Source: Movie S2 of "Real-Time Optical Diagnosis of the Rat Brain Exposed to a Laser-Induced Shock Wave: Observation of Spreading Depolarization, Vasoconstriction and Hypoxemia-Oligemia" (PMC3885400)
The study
The authors apply a laser-induced shock wave (a laser pulse fired at a light-absorbing target resting on the exposed skull) to the brain of anaesthetised male Sprague-Dawley rats, as a model of blast-induced brain injury, and follow the brain's response in real time with optical and electrical measurements.

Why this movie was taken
It is the larger-source condition. One 8-mm-diameter shock wave (0.7 J/cm2, about 85 MPa) was applied around the centre of the skull; a companion movie uses a 4-mm source placed to one side. The target was quickly removed and the brain was filmed through the skull with a CCD camera under near-infrared light (800±70 nm). No dye or genetic marker is used. Single grey-scale panel of difference images: the image taken immediately after the shock wave is subtracted from each later image, so brighter means more diffusely reflected (scattered) light than at that moment, darker means less. A small label at lower left appears to be an image number, not a clock. Frame interval, scale and orientation are not given for the file.

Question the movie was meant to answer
Does light scattering from the brain change after a shock wave centred on the skull, and if so where, when and how?

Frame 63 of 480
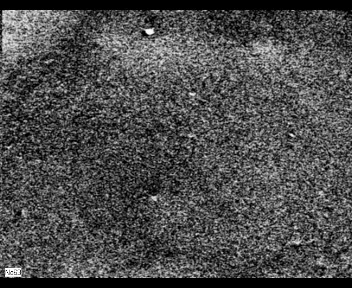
The cortex of an anaesthetised rat is being viewed through its skull, probably moments after a shock wave crossed its centre. Neurons and astrocytes normally hold steep ion gradients with ATP-driven Na⁺/K⁺ pumps, while pial vessels and capillaries supply oxygen and glucose. Near-infrared light returning from this tissue is scattered by membranes, mitochondria and other organelles, so cell swelling, shrinkage of the extracellular space or mitochondrial changes can alter it. Around 800 nm, oxy- and deoxyhaemoglobin absorb almost equally, so blood oxygenation should matter little, but blood volume still can.

The experiment asks whether the mechanical insult upsets this balance. In other brain injuries, leaked K⁺ and glutamate can trigger spreading depolarization, a wave of near-complete ion-gradient collapse that crosses grey matter at millimetres per minute. That is one possibility here, and light alone cannot prove it.

The cortex has only just come into view: the field was dark in every earlier image, presumably because the target covered it. The image subtracted here is number 94, about thirty images later, so brightness compares this tissue with its own state a little afterwards, not with the instant after the shock. Brightness in one corner was far stronger while the field was still covered, so it is probably the target being withdrawn rather than a tissue response. A bright streak along the adjoining margin could be early tissue change or a settling skull surface. No ring or front marks the centre.

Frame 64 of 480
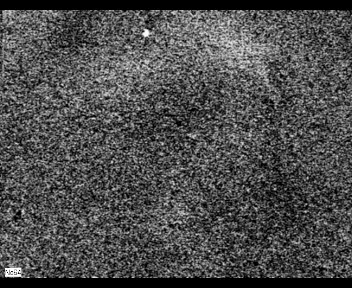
The exposed cortex and the skull over it change broadly within this single image step, but neurons and astrocytes give no sign of passing on a front of ion-gradient loss. The corner brightening drops to about a third, as expected if the target was still leaving the field, so tissue change or drying there now looks unlikely. Over the same step, tissue near the adjoining margin turns from slightly darker to clearly brighter than its reference, and one flank turns from slightly brighter to darker.

These opposite shifts are large and appear at once over wide areas. A depolarization wave recruiting neighbours by K⁺ and glutamate should instead begin locally and move across successive images. A sudden mechanical change is likelier: the head or skull may be resettling, or fluid redistributing over the bone, once the target is lifted. Vessels reacting quickly to pressure or to its release could add to it, and light alone cannot separate these.

Several of the small bright spots have also vanished or weakened, which fits slight movement. Whether the margin patch fades, holds or travels will help decide.

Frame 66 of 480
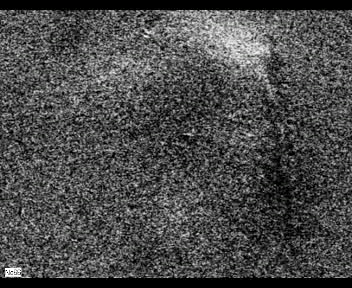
A patch of cortex near one margin, away from the field's centre, now differs strongly from its reference state, through a change in cell structure, blood content or the skull surface above it. Its brightness has nearly doubled over two images, building on the patch that appeared in the last step, and a narrow extension runs along its sharp outer edge. Because the reference is a later image, this says that the tissue returns more light now than it will then.

If neurons and astrocytes there are losing their ion gradients, water entry, dendritic beading and mitochondrial changes could together alter scattering. Constricted vessels holding less blood would also return more light. Both are guesses, and the patch has brightened without travelling, so a spreading depolarization is possible but not shown.

The tissue flanking it has darkened further in a band, perhaps from more blood or a different phase of cell swelling. However, the abrupt bright-dark boundary could also be a skull or muscle edge that shifted slightly, or fluid moving over the bone.

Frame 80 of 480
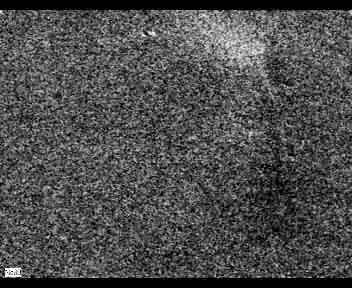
The cortex under the bright patch holds its altered scattering or blood content in one place, and the change is now easing instead of spreading. The patch stays about as strong through the first half of this interval, then weakens modestly without its inner border advancing toward the shock's centre. The dark flanking band also becomes shallower, and the broad, faint contrast across the central cortex flattens into noise.

A spreading depolarization should recruit neighbouring grey matter as K⁺ and glutamate diffuse outward, so this fixed, fading pattern argues against a wave crossing here, although the unknown frame interval leaves a very slow one possible. A local vascular response is still plausible: vessels under the patch may be refilling as those in the dark band lose excess blood.

Bright and dark tissue fading together along one continuous edge, however, fits a small head or skull shift settling back at least as well, so I gave too much weight to a cellular cause in the last note.

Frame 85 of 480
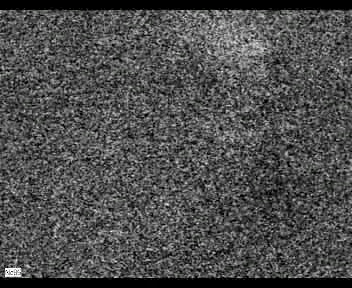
The cortex is losing its early optical contrast quickly, with no sign that neurons and astrocytes are passing a wave of ion-gradient loss to their neighbours. The bright patch drops by about two fifths over these few images and stays at the same margin, while the dark flanking band loses nearly half its depth. Both are approaching their state in the later reference image, which is not the same as recovering to the condition just after the shock.

A weak bright area between the patch and the central cortex neither grows nor joins it. Tissue just inside the patch looks slightly darker in the last image, but this is within the flicker so far. If it marks early cell swelling or rising blood volume, it should deepen and move.

Bright and dark areas fading together in fixed proportion would fit vessels adjusting their blood content. It fits a head or skull shift relaxing, or fluid settling over the bone, equally well. The small paired bright-dark spot, probably a movement marker, flickers and is gone in the last image, which slightly favours movement without excluding a vascular contribution.

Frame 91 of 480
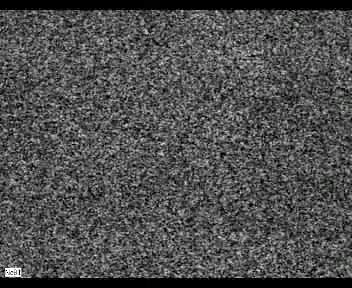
The cortex now looks almost identical to the reference image, but that image was taken only three images after this interval ends, so the match does not show recovery from the shock. The bright patch persists for the first few images, then fades to about a fifth of its strength, while the dark flanking band flattens with it. The tissue there is truly changing, since both sides of the edge have altered greatly since the cortex came into view; what it has not been shown to do is return to a resting state.

The slight darkening just inside the patch neither deepened nor moved, so it gives no support to early cell swelling or a rise in blood volume there.

In other work, neurons and astrocytes recovering from a spreading depolarization restore their gradients by pumping, but only after a front has crossed the tissue, and none is visible here. Vessels changing calibre, or a skull or fluid shift relaxing, remain the likelier guesses. The small paired spot came back intermittently while the patch faded, so its disappearance was weaker evidence for movement than I suggested.

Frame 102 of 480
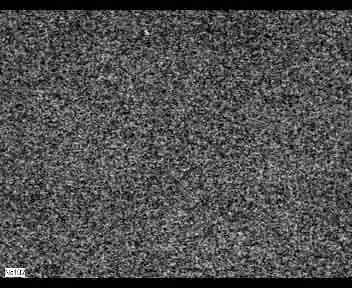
The cortex near the margin keeps changing in the same direction, passing through the reference image itself at number 94, which appears blank because it is subtracted from itself. The former patch goes from slightly brighter than that image to clearly darker, and its dark flank from darker to brighter, without pausing at zero. This is therefore no overshoot of a resting level by refilling vessels or swelling cells. It is the earlier slow change running on, with the zero level set partway through it.

That continuity fits one relaxing process, such as a skull or fluid shift settling after the target was removed. Vessels in the patch gaining blood while those in the flank lose it would look the same.

Toward the opposite margin, tissue near the midline begins to brighten faintly in the last images. It is barely above flicker and must persist before it counts as a response. The central cortex shows no coherent front, so spreading ion-gradient loss in neurons and astrocytes remains without optical support so far.

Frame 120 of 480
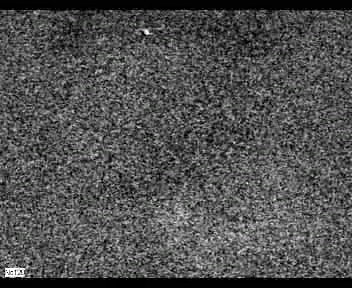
The cortex now shows two changes that should be kept apart. Near the former patch the tissue darkens further and then levels off by the end, while the old dark flank brightens and levels off with it. That is the earlier settling coming to rest, and it need not involve neurons or vessels responding to the shock.

Toward the opposite margin, near the midline, cortex brightens more than the settling pattern predicts, and a compact focus appears within a broader bright area. Fewer absorbing red cells would return more light, so vessels there may be constricting. Changes in dendrites or mitochondria, or direct mechanical injury, could also raise scattering. A diffuse part of the central cortex darkens slightly, perhaps with more blood or some cell swelling.

The focus strengthens in place without an advancing edge, so K⁺ and glutamate recruiting successive neurons and astrocytes is not shown, though a weak start to depolarization remains possible. A drift in head position or illumination could contribute to the broad part, but would not readily produce the compact focus.

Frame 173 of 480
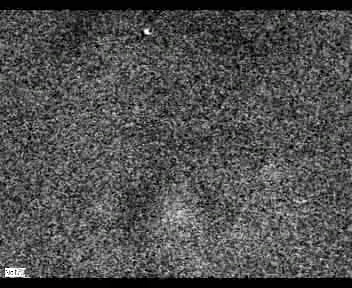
The cortex around the midline focus now starts to send out a travelling scattering change, so a spreading depolarization becomes a real possibility. The focus strengthens in the first half of the interval and then roughly holds. From about image 150 a dark band forms on each side of it, deeper on one side, and a faint bright rim beyond each band begins to move outward in the last twenty images or so.

The same tissue brightens slightly before it darkens. In rats, blood volume during a spreading depolarization falls briefly, rises strongly, and then stays low for a long time (PMC9714680); less and then more blood would give this bright-then-dark order. Cell swelling and mitochondrial changes could do so too, and the depolarization itself is inferred.

A drift in illumination or a displaced vessel would not readily move rims away from the focus on both sides at once. The rims are weak, however, and have covered only a short distance, so their progress must continue. The focus itself brightened before the rims appeared, so it may mark the injured or constricted tissue from which they set out.

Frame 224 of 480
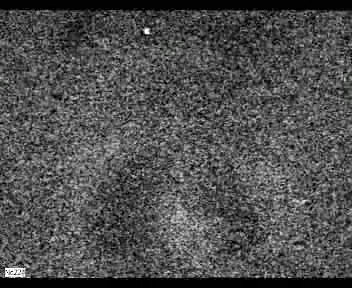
The scattering change is now clearly travelling outward through cortex on both sides of the focus, making a spreading depolarization the leading explanation. On each side a faint bright rim moves away from the focus at about the same pace, and a dark band widens behind it, so the weak notch on the second side has become a matching band. The two rims form an arc that nearly closes over the midline. The central focus stays bright but becomes slightly more diffuse.

Head movement cannot easily drive two bands apart, especially while the small bright spot stays put.

In other work, K⁺ and glutamate released by depolarizing neurons recruit their neighbours, with swelling and then vascular responses following. The bright rim and dark band may be successive phases of that sequence, perhaps brief constriction and then dilation, though light cannot separate scattering from blood volume. In rats, such a wave started on one side did not cross the midline (PMC6774394). The near-symmetry therefore probably means that both hemispheres were triggered almost together close to the midline, if the focus truly lies there.

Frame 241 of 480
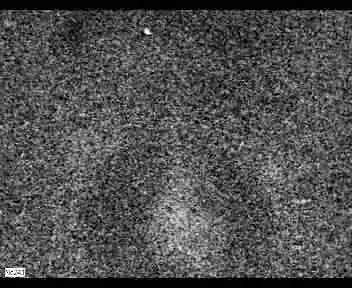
The two outward-moving changes are still spreading through the cortex, which strengthens the case for spreading depolarization in the tissue on either side of the focus. Both bright rims lie farther out than before, having moved at much the same pace, and each dark band follows and widens. The second side's rim is only about half as strong, so its progress is harder to see.

Between the bands, the midline tissue brightens sharply: the focus gains strength and a narrow extension toward the central cortex rises with it. The extension brightens along much of its length together, far faster than the rims travel. That suggests a shared cause, such as parasagittal vessels or the sagittal sinus losing blood, more than neurons recruiting one another along it.

Away from the midline, each patch of tissue passes through a brief rise in scattering and then a dip; only midline tissue goes on to a stronger rise. In other work, blood volume stays low after depolarization, which would return more light, and lasting changes in dendrites or mitochondria could do the same. The focus was bright before the bands formed, however, so it may also include tissue altered directly by the shock.

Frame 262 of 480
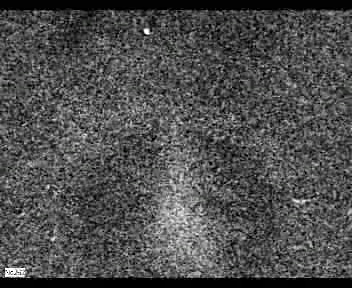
The paired scattering changes are still travelling through the cortex, now toward the shock's centre as well as outward, as expected if spreading depolarization is recruiting fresh grey matter on both sides. The dark bands reach farther along each flank of the focus and broaden, while the bright rims move on at an unchanged pace. The rim fades most at the outer part of the second side, which was already less distinct. Cells there may depolarize less synchronously, or the signal may be sinking into noise.

Behind the bands, the midline strip brightens further along most of its length at once, and its base widens moderately. Parasagittal cortex that the waves have already passed could have constricted vessels holding less blood. A sagittal sinus whose blood volume has fallen would also explain why the whole strip changes together, without requiring neurons there to have depolarized. The strip's far end, by contrast, brightens at about the time the rims reach its level, so some of its lengthening may be the waves' own leading phase. The steady small bright spot continues to argue against head movement.

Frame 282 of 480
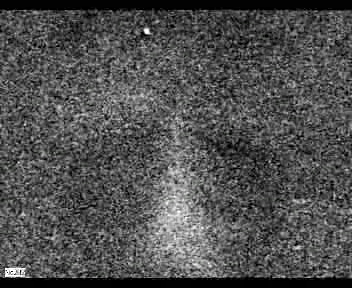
The scattering changes are still advancing through cortex on both sides of the presumed midline, consistent with neurons and astrocytes continuing to recruit fresh grey matter by spreading depolarization. On the better-resolved side, the bright rim is a faint arc ahead of the dark tissue, and by the end its clearest part lies close to the midline and nearer the shock's centre.

The opposite hemisphere carries a rim too, but it is about half as bright and lies on cortex that was already dark, so it shows mainly as a lighter edge ahead of a deepening dark band. Near the midline it reaches each level some ten to twenty images after its partner. The two hemispheres therefore seem to run the same sequence with a short delay, the second with a weaker first phase and a stronger dark one. Fewer cells depolarizing together, or vessels dilating more, could cause that difference.

Behind both bands, the bright strip strengthens and forms a wedge, broad near the original focus and tapering toward the front. The focus was bright before the rest, so the wedge may combine early altered tissue at its base with reduced blood volume in the sagittal sinus or parasagittal vessels along its length.

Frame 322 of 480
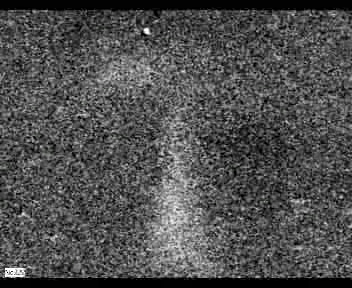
The cortex in both hemispheres still carries an advancing scattering wave, now past the level of the shock's centre, so neurons and astrocytes are probably still recruiting fresh tissue. In the first hemisphere the bright rim strengthens as it travels toward the margin of the early transient patch, with darker tissue behind it. Passive diffusion of K⁺ should slow and fade with distance, so this steady advance, roughly a fifth of the image width per hundred images since the rims appeared, favours active regeneration. The rim's lateral part fades, leaving a more compact patch near the midline.

The opposite hemisphere's rim follows ten to twenty images behind and remains much weaker, barely lifting the dark cortex it crosses. Its deepest dark area stays nearly in place and blurs, so vessels there may stay dilated, or cells swollen, after the front has moved on.

Along the midline, the bright strip lengthens and its narrow part strengthens slightly, but it does not spread sideways into tissue the bands have crossed. Its base reaches a plateau and starts to dim a little by the end. Reduced blood volume in the sagittal sinus or in parasagittal vessels could explain much of the strip, alongside altered cortex.

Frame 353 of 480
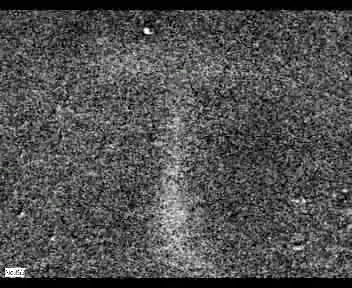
The wave in the better-resolved hemisphere appears to be losing strength as neurons and astrocytes near the far margin are reached. Its bright patch holds for the first half of the interval, creeping only slightly onward, then fades to a diffuse trace. The front may be running into less excitable tissue or the edge of the visible cortex, or its cells may be depolarizing less synchronously, so the steady pace I described last time has not continued.

In the opposite hemisphere the trailing rim gains strength and, in the last images, becomes plain as a faint bright area at about the same level. It is the wave already followed there rather than a new one, and its first phase may show better because it has reached cortex that was less dark.

Close behind both fronts the tissue turns darker than it was, repeating the rise-then-dip order seen nearer the origin, while older dark tissue farther back grows slightly shallower, probably as cell swelling resolves or excess blood drains. The midline strip stays narrow and its broad base dims by about a sixth, so the vasoconstriction or reduced sinus volume I proposed may be starting to ease there.

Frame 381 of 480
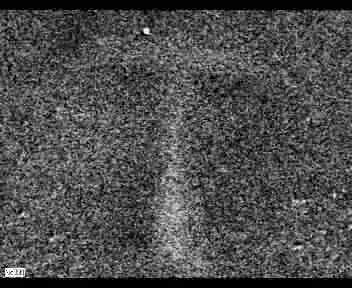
The second hemisphere's travelling scattering rise is now the stronger one, so neurons and astrocytes on both sides of the presumed midline are probably carrying separate spreading depolarizations, one lagging behind the other. The bright area there strengthens until both hemispheres have similar patches mid-interval, then creeps toward the far margin as a thinner band. It passes the levels near that margin about 20 to 40 images after its partner did. A dark area becomes distinct just behind it.

In the first hemisphere the patch fades to a trace farther on, while tissue at its trailing edge stays slightly darker. The rise-then-dip order fits cells depolarizing first and then swelling, or vessels filling with blood, and it now appears close behind both fronts.

The midline strip continues to ease from its base: the wide part loses about a fifth of its brightness and narrows, while the tip stays nearly as bright until the last images. Vessels near the original focus may be refilling, or cells there recovering, before those farther along. A fixed dark spot near the far lateral corner may be uneven lighting.

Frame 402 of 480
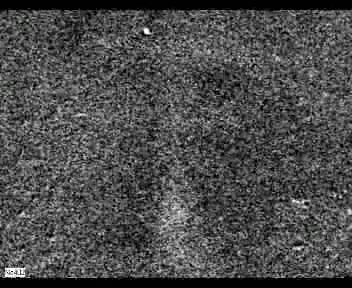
The two spreading depolarizations are probably dying out or leaving the visible cortex, because the second hemisphere's bright band dissolves into a diffuse trace near the far margin. The tissue of the early transient patch, dark since the first settling, has returned to about its reference level as the front arrived. Behind it a compact dark area stays in place to the end, so cells there may still be swollen, or vessels still overfilled, after the depolarization itself has passed. The first hemisphere shows no new front.

The clearer change is along the midline, where the strip's narrow part loses about two thirds of its brightness and leaves a shorter bright wedge at its base. The base began to dim earlier and keeps dimming more gradually, having started from a much brighter level, so it outlasts the tip without being fixed. The tip's rapid loss could be refilling of the sagittal sinus or nearby veins, while the base eases slowly as constricted vessels, dendrites or mitochondria recover. Darkening of adjoining cortex could also mask the tip. The fixed bright spot makes head movement unlikely.

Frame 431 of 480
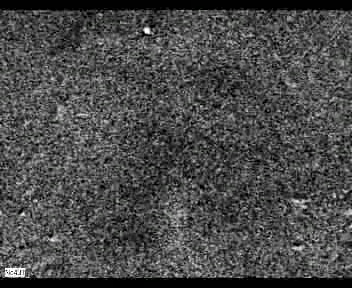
The cortex is passing from travelling waves into slow recovery, with no new front in either hemisphere. The bright wedge at the midline base dims steadily to about half and narrows to a faint remnant, so whatever kept it bright, whether constricted vessels or altered dendrites and mitochondria, continues to ease.

Where the strip's tip used to be, tissue near the shock's centre becomes darker than its reference level over the second half of the interval, joining the dark areas on both sides. The sagittal sinus and nearby vessels have probably refilled beyond their volume at that reference, though cell swelling could also lower scattering. Because spreading depolarization rarely crosses the midline, a shared venous change explains this bridge more easily than neurons recruiting one another.

The compact dark area behind the second hemisphere's lost front holds its depth, and cortex beside the wedge on the first side is darker than it was when the waves passed. Swelling or excess blood in these places has not yet begun to clear, so recovery is far from complete.

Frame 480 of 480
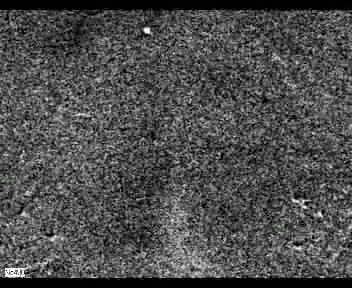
The midline cortex has not finished recovering: after staying faint at first, the wedge at its base brightens again around mid-interval, mainly between images 455 and 460, spreads along the near margin and continues to strengthen to the end. I was wrong to read its earlier fading as steady easing. Vessels there may be holding less blood again; in rats, blood volume stays below its starting level long after a spreading depolarization (PMC9714680). Renewed changes in dendrites or mitochondria could also raise scattering.

A dark flank stands out beside the wedge as it brightens, but it does not itself deepen and no band moves outward, so a second depolarization is not shown. The dark bridge near the shock's centre becomes shallower and patchier, and the compact dark area in the second hemisphere weakens, suggesting that swelling or excess blood is starting to resolve there.

The cortex thus ends with its travelling changes gone but its midline brighter, and parts of both hemispheres still darker, than the reference. Depolarization remains the best explanation for the waves, though light alone cannot confirm it.

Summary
Neurons and astrocytes maintain ion gradients with ATP-driven pumps, while vessels supply the oxygen and glucose. Gradient loss, cell swelling and blood-volume changes can all alter near-infrared scattering. The cortex comes into view at frame 63, but every image is compared with frame 94. The bright margin patch of frames 64-91 therefore fades to zero by construction, then runs on past it and levels off by about 120, as one settling process, probably mechanical or vascular. Separately, a bright focus grew near the presumed midline from about frame 105. From about 150, a bright rim followed by a dark band moved outward on each side of it, at nearly equal pace. The rim weakened near the far margin by about 353 in the first hemisphere and 402 in the second. This brightening-then-darkening sequence fits spreading depolarization, in which released K⁺ and glutamate recruit neighbouring cells, with swelling and vascular responses following. Between the waves, a midline strip brightened along most of its length together around 240-255. Its base dimmed first, its tip was mostly lost by 402, and its base brightened again from about 455 to the end, perhaps as vessels held less blood. Real elapsed times are unknown.

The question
Partly answered: scattering changes after the shock wave as travelling disturbances, beginning near the midline toward one margin. Frames 63-102 show no coherent front. Rims move outward in both presumed hemispheres from about 150, steadily at roughly a fifth of the image width per hundred images, the second some 10-20 images behind at the same level, with a wider gap near the far margin. Brightening leads, darkening follows, and only midline tissue stays brighter for long; at 480 it is still bright and parts of both hemispheres are still dark. In the companion movie, with a 4-mm source to one side, a similar bright-then-dark spread stayed largely on one side, which links the pattern to where the shock landed. Light alone cannot separate cell changes from blood volume or prove depolarization. Without an uninjured control, the timing also cannot prove that the shock caused it, and the state before or just after the shock is not the reference. Speed in millimetres, delay and exact anatomy cannot be measured without frame interval, scale and orientation.

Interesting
1. The focus arose toward one margin, not at the field centre where I assumed the shock landed, and brightened tens of images before the waves left it (frames 105-150). Cortex there may be more excitable, or pressure may have concentrated there. I am moderately sure of the position and unsure of the cause. Pressure mapping, a marked target position and K⁺ electrodes at both sites would test this.

2. Both hemispheres carried a wave from the start, nearly in step, although the second hemisphere's rim is so faint until about frame 340 that it is easily missed. In rats a wave started on one side did not cross the midline (PMC6774394), so two nearly simultaneous depolarizations are likelier than one crossing. I am fairly confident of the short lag. Paired DC electrodes, with NMDA-receptor blockade in one hemisphere, would test independence.

3. The midline strip brightened far faster along its length than the waves travelled, lost half its brightness at the base (about 370-385) before the tip (about 390-404), and then brightened again at the base without new outward waves. Parasagittal vessels or the sagittal sinus may empty and refill, or dendrites and mitochondria may change again. I am confident of the sequence and unsure of the cause. Laser speckle flow imaging, multi-wavelength blood-volume imaging and two-photon imaging of dendrites would separate these.

